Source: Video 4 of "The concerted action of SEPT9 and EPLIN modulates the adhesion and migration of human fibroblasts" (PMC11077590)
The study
The authors change the levels of SEPT9 (a septin, part of a filament-forming cytoskeletal system) and EPLIN (an actin-bundling protein, previously identified as a SEPT9 binding partner) in cultured human skin fibroblasts, and examine adhesion, migration and actin organisation.

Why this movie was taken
It shows live 1306 dermal fibroblasts transiently transfected with GFP-EPLINΔLIM, a version of EPLIN without its central LIM domain, the region studied for its role in the link to SEPT9. Companion movies show wild-type cells (Video 2) and EPLIN knockdown cells (Video 3). Cells were treated with 100 nM SiR-actin, a live actin dye, for 15 h before microscopy. Per the caption, gray is SiR-actin; no separate GFP channel is identified. Single panel; the printed clock runs from 00:00 to 05:52 h. The usual interval in the study is 7.5 min, which fits the clock and frame count but is not stated for this movie. The length of the scale bar is not given.

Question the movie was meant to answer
How are lamellipodia and other cell protrusions distributed, and how do they change over time, in fibroblasts expressing EPLIN without its LIM domain?

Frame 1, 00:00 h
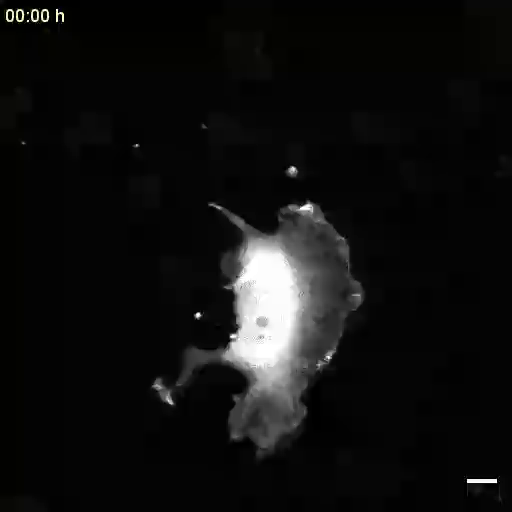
A single dermal fibroblast is spread on the substrate, with several protrusions extended at once and no single dominant front. Fibroblasts normally move by Arp2/3-driven branched actin polymerisation pushing out a thin lamellipodium. Adhesions anchor the lamella behind it, and myosin pulling on actin bundles draws up the rear. EPLIN is known to bundle and stabilise actin filaments and to restrain branching. This cell is expected to express EPLIN lacking the LIM domain, the region studied for its link to SEPT9 and the septin system, though no GFP channel confirms that here. The movie asks where protrusions form without that domain and whether they persist.

At the start, the cell has a broad, thin lamella along one flank, with SiR-actin concentrated in short patches at its margin and in one small bulge, so actin assembly or folding is probably local rather than continuous along the edge. A second ruffled lobe extends from one end of the body. From the opposite flank come a thin spike and a narrow, bent process with an actin-rich tip, perhaps retraction fibres still attached. Long stress fibres are not evident in the lamella; the thick cell body is saturated, hiding any there. One frame cannot show which edges are advancing.

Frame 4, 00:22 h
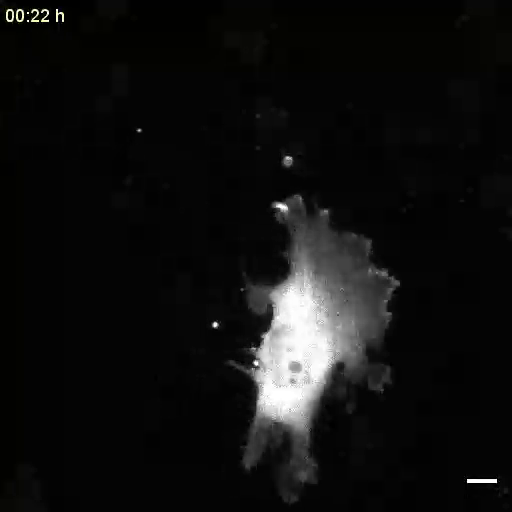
The fibroblast has gained a direction. It advances on the broad lamella and at the lobed end while withdrawing from the opposite flank, and the cell body follows obliquely between these two fronts, its nucleus travelling nearly two scale bars in 22 min. The earlier guess about retraction fibres holds: within about 7 min the spike collapses to an actin-rich knot and the bent process thins, and by 22 min only a short stub and fine threads remain. Adhesions there probably let go as myosin contracted the flank.

The lamella's margin moves outward but turns jagged, and a notch now separates its lower part from the cell body. Protrusion is therefore uneven, perhaps because branched assembly continues only at spots between stalled or withdrawing ones. The end lobe lengthens and splits into two narrow processes, probably where the edge between two anchored sites retracted.

Protrusions thus persist in place on one side while changing shape within minutes. One cell cannot assign this to the missing LIM domain.

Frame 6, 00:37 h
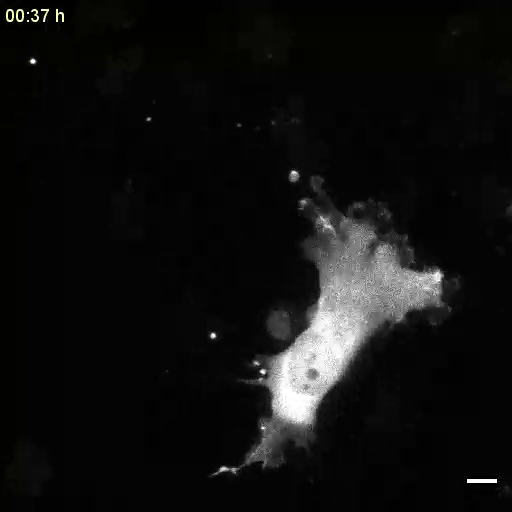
The fibroblast resolves its two competing fronts into one axis, with a fan-shaped front on the lamella side and a tail at the opposite end. The end lobe, which had been extending with the nucleus moving toward it, now fails as a front. At 00:30 its two processes splay apart and one briefly spreads a small fan; by 00:37 the other has largely withdrawn and the first has narrowed into an actin-rich strand, probably still adhered while myosin pulls the rear in.

The front is not a continuous lamellipodium. The lower lamella withdraws, leaving a concave flank, while a side lobe with an SiR-actin-rich tip and faint ruffled lobes push outward. The signal across the lamella rises, so cytoplasm may be filling it and thickening it, though actin could also be accumulating. The nucleus, outlined with dark probable nucleoli, shifts only slightly, so the edges reorganise faster than the body moves. The deleted LIM domain lies between two actin-binding domains (PMC13329885), so EPLINΔLIM may still bundle actin, and scattered protrusion cannot be read as lost restraint on branching.

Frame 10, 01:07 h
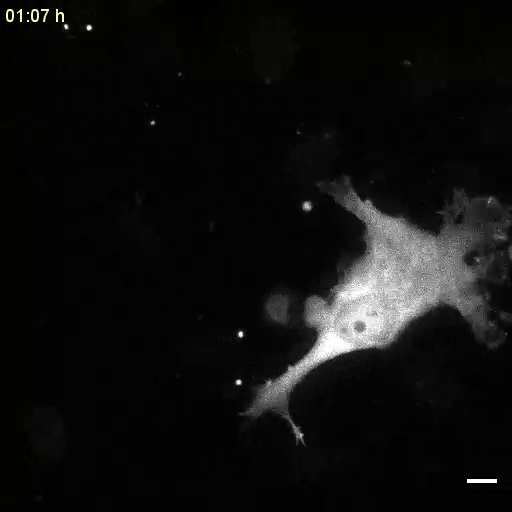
The fibroblast now moves as a whole: the nucleus, tracked by its dark nucleolus, speeds up with each frame and travels about two scale bars in 30 min, catching up with the edges that had run ahead of it. The broad rear narrows into a long tail. Its old end strand stays attached through 00:52 and is gone by 01:00, so release there looks abrupt, probably adhesion failure under myosin tension. A spiky side branch on the tail lengthens by 01:00, partly because the tail recedes around it, then shortens slightly.

The single fan does not hold. By 01:00 it divides into several lobes, and by 01:07 one side spreads a thin, ruffled sheet to the field's edge while the upper lobe shrinks to a narrow arm. A flank spike lasts only two frames. Protrusions probably compete for actin and membrane, but neither side has won: the nucleus heads between the sheet and the arm, not toward the larger sheet. Fast travel and scattered protrusion coexist in this cell, without showing what EPLINΔLIM does to its actin.

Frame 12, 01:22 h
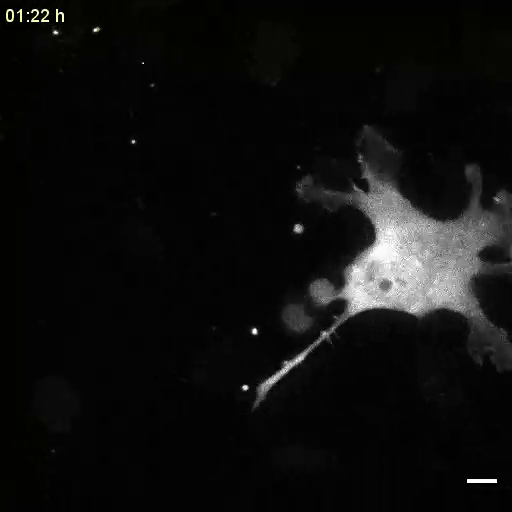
The fibroblast keeps travelling while its front reorganises again: the nucleolus moves about 0.8 scale bar in each interval, so the nucleus has reached a steady pace. It holds a course between the upper arm and the ruffled sheet, as if traction from both were being averaged. By 01:15 the arm sprouts a spike and small lobes. By 01:22 one lobe has become a thin, actin-edged sheet and another a lateral process, while the ruffled sheet has broken into narrow arms separated by concave gaps. Tension along the free edge between anchored arms probably shapes those gaps.

At the rear, the clawed side branch is gone by 01:15 and the tail thins to a strand. Its tip barely moves, so this adhesion still holds while the advancing body stretches the tail and probably draws its cytoplasm forward. Protrusions are short-lived and widely distributed, yet net travel continues; one cell cannot show whether the missing LIM domain causes this.

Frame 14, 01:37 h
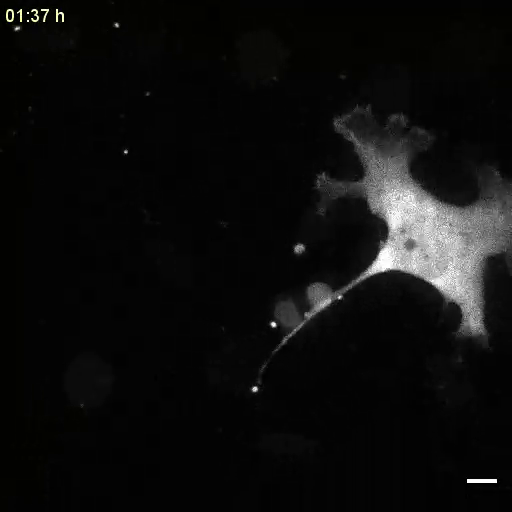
The fibroblast builds up its upper arm without yet turning fully toward it. Its nucleolus keeps the same course at about 0.8 scale bar per interval, between that arm and the far-side lobes. The arm widens and brightens, probably as cytoplasm flows in behind its edge. The arm's sheet splits into two lobes by 01:30, then becomes a broader head with several small, actin-edged lobes, so assembly is renewed at separate spots. The lateral process shrinks to an actin-rich, ruffled knob, then re-extends by 01:37 as a thin, claw-tipped process, suggesting one site can repeatedly protrude and withdraw.

The lower arm loses its ruffled end by 01:37, while on the far side the gap between narrow arms closes, leaving a broad lobe. The rear tapers into a bright cone, and the tail thins to a filament. The tail's end now creeps forward by about a scale bar, so its adhesion may be slipping or partly peeling, although the tail has not released. Its bend suggests either extra attachments along its length or uneven tension.

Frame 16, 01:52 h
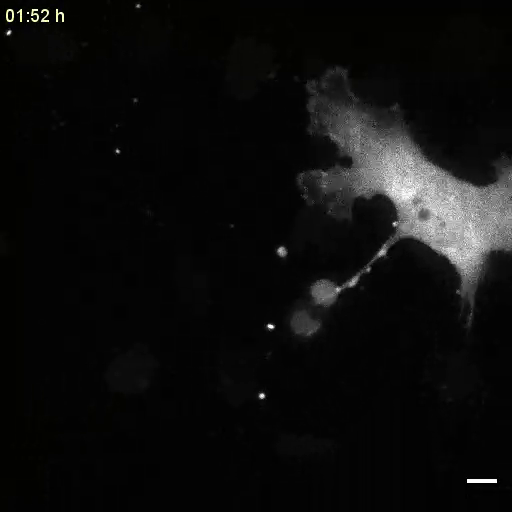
The fibroblast is letting go behind while consolidating its front. The tail shortens slowly until 01:45, then between that frame and 01:52 its outer half disappears, with the end jumping forward by about three scale bars. The suspected slipping was thus a prelude to adhesion failure, probably under stored tension. The surviving strand is beaded, as thin cell tubes often become when tension or actin support changes, though retraction could also bunch up its contents. The bright rear cone has emptied by 01:45, and the lower arm tapers to fine strands, probably retraction fibres.

At the front, the upper arm's head extends while its inner side lobes fuse and withdraw. The lateral process first narrows to a spindle, then spreads into a wide ruffled sheet, supporting a site of repeated protrusion. Protrusion now favours one side, yet the nucleus slows to about 0.4 scale bar in the last interval, so tail release has not visibly sped up the body.

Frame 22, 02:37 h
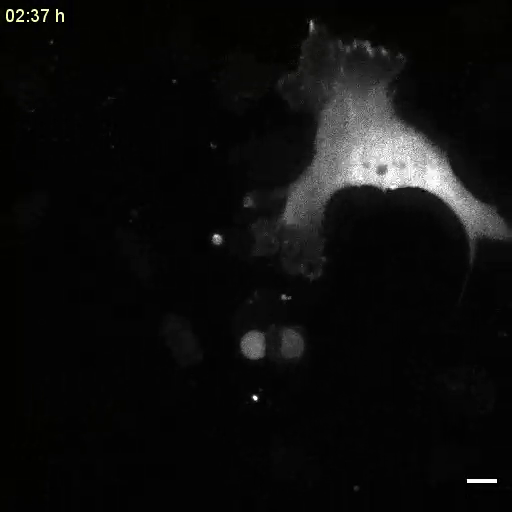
The fibroblast briefly builds one broad front, then pulls it apart into separate arms. By 02:07 the upper arm and lateral process have merged into a thin, ruffled sheet, but between 02:15 and 02:22 a cleft opens in it. By 02:37 a smooth concave edge separates an upper fan from a lower arm extending sideways and rearward. Assembly or adhesion probably failed midway, letting tension draw in the unsupported membrane. The fan carries a row of SiR-actin-rich spots, likely ruffles or local actin assembly, while the lower arm ends in a faint ruffled sheet.

The old tail finishes retracting: its strand is a short stub by 02:22 and only a knot at 02:30. The rear becomes an arch strung between the lower arm and a new, thinning tail on the far side. The nucleus slows to about 0.2 scale bar per interval by 02:07, then recovers to about 0.5 as the fan advances. Recovery coincides with both tail resorption and arm extension, so its cause remains open.

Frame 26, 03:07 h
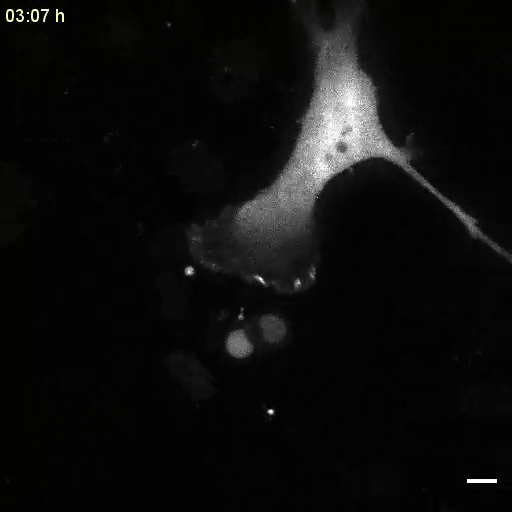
The fibroblast now pulls along two opposing arms. The lower arm's ruffled patches merge by 03:00 into one broad, thin sheet with SiR-actin-rich spots along its margin, and brighter cytoplasm fills in behind. Because this sheet is still widening at 03:07, the cell can sustain a lamellipodium for a while. The upper fan narrows at its neck, reaches the field's edge by 03:00, and shows a deep notch by 03:07; its outer fate is hidden.

The nucleus travels about 1.5 scale bars, fastest near 02:52, on a course between the arms. Its row of nucleoli swings by roughly 50–60° toward the arm-to-arm axis, suggesting the nucleus is reoriented as the cell elongates, probably by cytoskeletal forces.

The far-side tail loses its side fibre by 02:52, then drains and straightens into a taut strand that runs out of the field, so it is probably still anchored. Protrusion no longer favours one side, and two competing fronts have returned.

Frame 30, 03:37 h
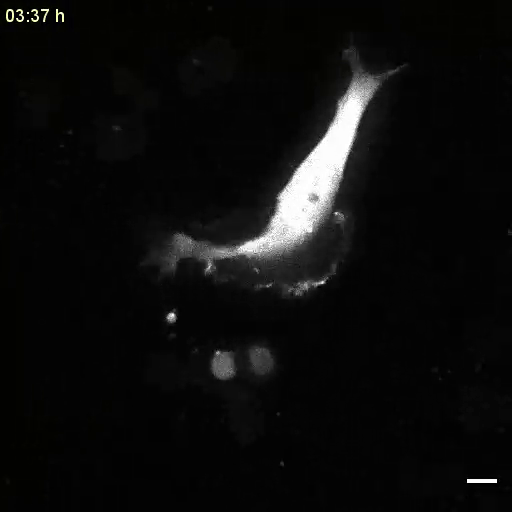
The fibroblast reverses its polarity: the lower sheet wins the contest between the two fronts, and the upper arm, once the leading edge, becomes the rear. The far-side tail goes first. Its end, beyond the field at 03:15, lies inside it by 03:22, and only a corner remains at 03:30, so it was probably under tension until its anchor failed. The upper arm then narrows and pulls back into view, ending in a fork. One prong grows from a flank spike whose base was present at 03:15, probably an anchored point left behind as the arm shrinks.

The cell body narrows and brightens, probably because contraction packs cytoplasm and actin into a thicker body. The nucleus nearly stalls around 03:22, then jumps about 1.3 scale bars in the last interval. This surge follows tail release but coincides with upper-arm retraction, so release alone may not explain it.

The lower sheet breaks into lobes. By 03:37 a narrow arm reaches sideways, while a thin, actin-edged lamellipodium wraps around the advancing body, so the winning front remains uneven.

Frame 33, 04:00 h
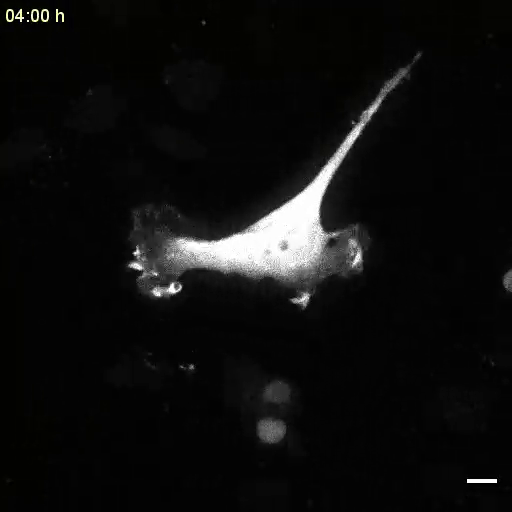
The fibroblast confirms its reversed polarity, then turns its new front toward the sideways arm. The nucleolus travels nearly two scale bars, at a steady 0.6–0.7 per interval, so the earlier surge was brief. Its heading bends toward that arm, and the row of nucleoli rotates the same way, probably as the cytoskeleton realigns the nucleus.

The sideways arm thins to a slender process by 03:52, flanked by faint sheets. By 04:00 it is broad and bright, probably filled with cytoplasm, and carries ruffled lobes with SiR-actin-rich folds, one of them ring-shaped. Meanwhile the lamellipodium around the body breaks up, its actin concentrating at two sites by 03:45; by 04:00 these remain as a ruffled lobe and a small tuft, with the edge between them withdrawn.

The old upper arm drains into a tapered tail. Its fork and a later side spur are resorbed, but its tip does not retract, so that adhesion probably still holds under tension. Polarised travel therefore coexists with fragmented protrusion.

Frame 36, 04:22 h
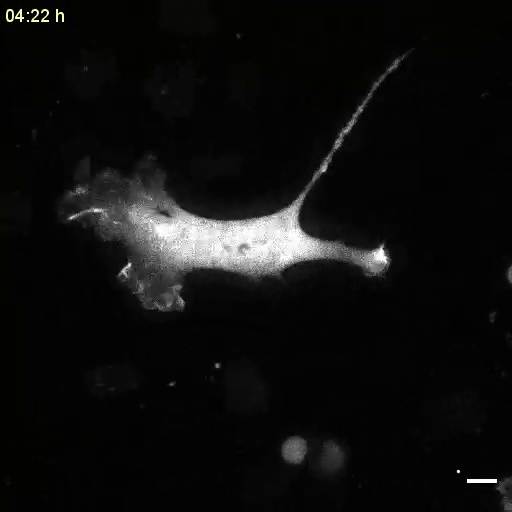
The fibroblast now puts its main protrusive effort into the former sideways arm, whose scattered lobes join into one broad, thin sheet. By 04:15 one stretch carries a nearly continuous SiR-actin-rich rim, but by 04:22 the rim has broken up and a cleft separates two lobes. The farther lobe leads, over two scale bars ahead of the 04:00 edge. The nucleolus follows at only about 0.4–0.5 scale bar per interval, so protrusion again outruns the body. The body dims as the front spreads, probably because cytoplasm moves forward and the cell flattens.

Behind, the tail drains into a thin, beaded strand. Its small side tufts are resorbed, but its tip barely shifts, so the anchor still largely holds. The actin-rich tuft beneath the body is gone by 04:07. The nearby ruffled lobe splits, then merges into one knob-tipped arm. Its tip edges outward while the body leaves, so it is probably anchored and partly drawn out, giving the cell two trailing attachments.

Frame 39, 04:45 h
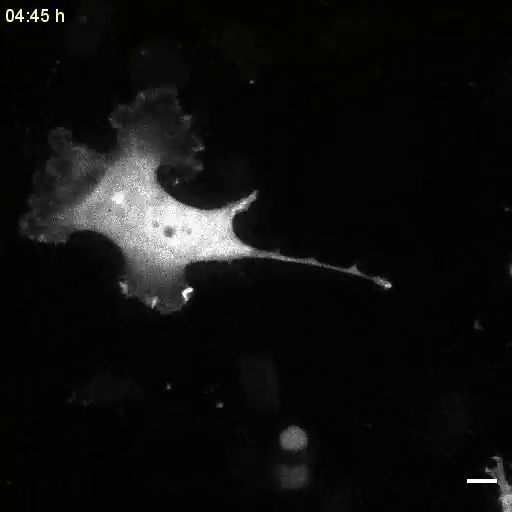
The fibroblast drops the first of its two trailing attachments and speeds up behind a front now split three ways. The old tail's tip retracts faster in each interval, by about one, two and then four scale bars, leaving a short stub by 04:45. This looks like progressive adhesion failure under contraction. The other attachment holds: its knob-tipped arm drains, forks briefly at 04:37 and stretches into a thin tail with a nearly fixed tip, supporting the earlier anchoring guess.

The nucleolus now moves about 0.8–1.0 scale bar per interval, double its earlier pace. It peaks before the fastest tail retraction, so recoil alone is an unlikely cause; reduced drag and front traction probably both contribute.

The leading sheet divides into a farther lobe and a new ruffled fan, which widens sideways and curls rearward by 04:45. The third lobe's margin barely advances, although its SiR-actin-rich folds change position, so ruffling there does not become net protrusion.

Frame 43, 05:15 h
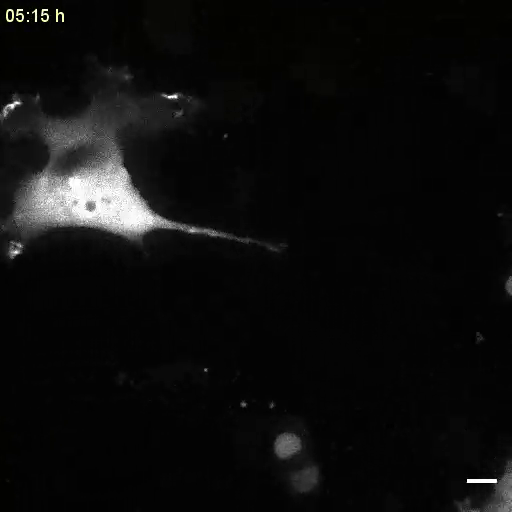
The fibroblast settles its three-way split by dropping one branch: the third lobe loses its SiR-actin folds, narrows by 05:00 and is only a flank spur by 05:15. That lobe was thus a failing flank, not a lasting front. The old tail's stub is resorbed by 05:07.

The remaining tail, previously nearly fixed, retracts in steps. Its tip moves about one, then 1.5 scale bars, pauses with a small forked end until 05:07, then slips another. This suggests repeated release and re-anchoring under myosin tension. The nucleolus first slows to about 0.5 scale bar per interval, then climbs to 0.9, accelerating even through the pause, so tail release alone cannot drive it.

The farther lobe divides around a gap, and its lower arm fills, probably with cytoplasm pushed forward, before leaving the field. SiR-actin concentrates at separate edges of both arms and the sideways fan, so protrusion stays fragmented during fast travel.

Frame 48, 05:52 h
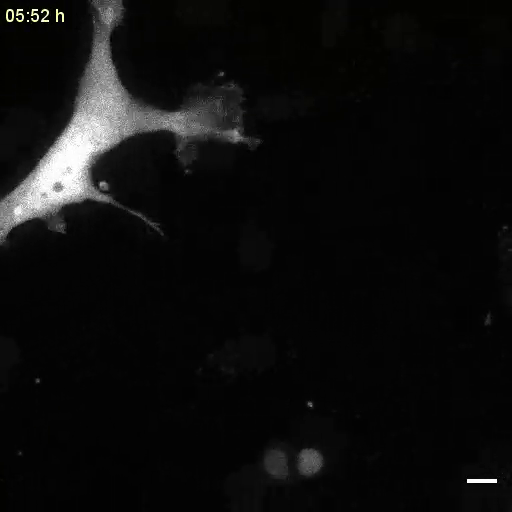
By 05:52 the fibroblast is pulling itself between opposing arms rather than following one front. Both leading edges lose their SiR-actin-rich rims by 05:22, although their margins look soft until 05:30 and may partly have lifted out of focus. From between them a thin process then thickens into a bright arm, carrying a ruffled tip at 05:37 and leaving the field by 05:52. Its former neighbour shrinks to a spike and is gone by 05:45, while the sideways arm rebuilds a ruffled fan. An actin-rich tuft at the opposite end gives way to a thick arm reaching the field's edge. A thin patch ahead of the nucleus shifts to the flank and probably becomes its concave gap.

The tail's tip holds until 05:22, then jumps about three scale bars by 05:30, consistent with adhesion failure. The nucleus has already slowed to about 0.4 scale bar per interval before this release and stays at 0.2–0.5 after it, probably because the arms oppose each other. Its nucleoli realign along the new long axis. So far protrusions have arisen at many sites and rarely lasted. The wild-type cell of Video 2 keeps a more compact outline, but one cell of each kind cannot assign the difference to the missing LIM domain.

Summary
A migrating fibroblast pushes out lamellipodia by actin assembly, grips through adhesions and contracts to bring up its rear. This cell appears to do all three, but keeps redistributing its protrusions. It starts with a broad flank lamella (00:00), withdraws the opposite side by 00:22, and by 01:22 travels behind several arms with a long anchored tail. Most of that tail disappears by 01:52. A merged sheet forms at 02:07, then splits into two competing arms by 02:37. The lower arm wins, so the former front becomes the rear by 03:37 and a thin, beaded tail by 04:22. After that tail retracts (04:45), the cell moves quickly behind a divided front, then is stretched between opposing arms (05:52). The upper arm finally wins: the sideways arm collapses at 06:15, spreads again from 06:22, thins and is lost by 07:22, and the body follows the upper arm out of the field, leaving only a trailing strand at 08:00. Followed frame by frame to 05:52, the nucleolus travels about 26 scale bars but ends only about 8 from its start, so motility is strong and directional persistence low. Adhesion and myosin activity are inferred, not seen.

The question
Partly answered. In this cell, protrusions are multiple, discontinuous and spread around much of the outline: flank and end lobes at 00:00, several arms at 01:22, a fan plus lower arm at 02:37, and separate frontal lobes at 04:22. Most change shape, merge or withdraw within minutes to tens of minutes. Broad lamellipodia do form (02:07, 03:00–03:07, 04:15), but their actin-rich rims soon break up, and former fronts can become tails. The cell fills only about 55–65% of its convex outline, against about 74–82% for the wild-type cell (Video 2) and the EPLIN-knockdown cells (Video 3), so its long arms and tails are the clearest difference. The knockdown cell also forms several lobes and travels quickly, whereas the wild-type cell, once isolated, moves little. These are single cells or few cells, the companion movies are noisier, edges sometimes leave the field, and no separate GFP channel is shown, so the difference cannot be assigned to the LIM domain. That domain sits between EPLIN's two actin-binding domains (PMC13329885), so deleting it need not abolish actin bundling.

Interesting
1. The signal fills cytoplasm and nucleus, sparing probable nucleoli, and stress fibres are not evident. The GFP-free companion movies do not resolve nucleoli, and Video 3 is often brightest at cell edges, so GFP bleed-through is a plausible contributor here; few thick bundles, cell thickness or saturation could also matter. The pattern is clear, its meaning uncertain. Test with separate channels, a SiR-only control and phalloidin staining.

2. Tail release does not reliably speed up the nucleus: it slows around 01:52 and 05:30, and speeds up before the fastest retraction around 04:45, although its largest jump (03:30–03:37) does follow a release. Front traction or opposing arms may set the pace. Confidence is moderate for the timing, low for the cause. Test with laser cutting of tails, traction force microscopy and adhesion labelling.

3. The row of nucleoli turns toward the new cell axis around 03:07, 04:00 and 05:52. The nucleus may be reoriented by actin or microtubule forces. Confidence in realignment is fairly good, though projection or nucleolar rearrangement could contribute. Test with a nuclear marker in 3D, with and without LINC-complex disruption, which uncouples nucleus from cytoskeleton.

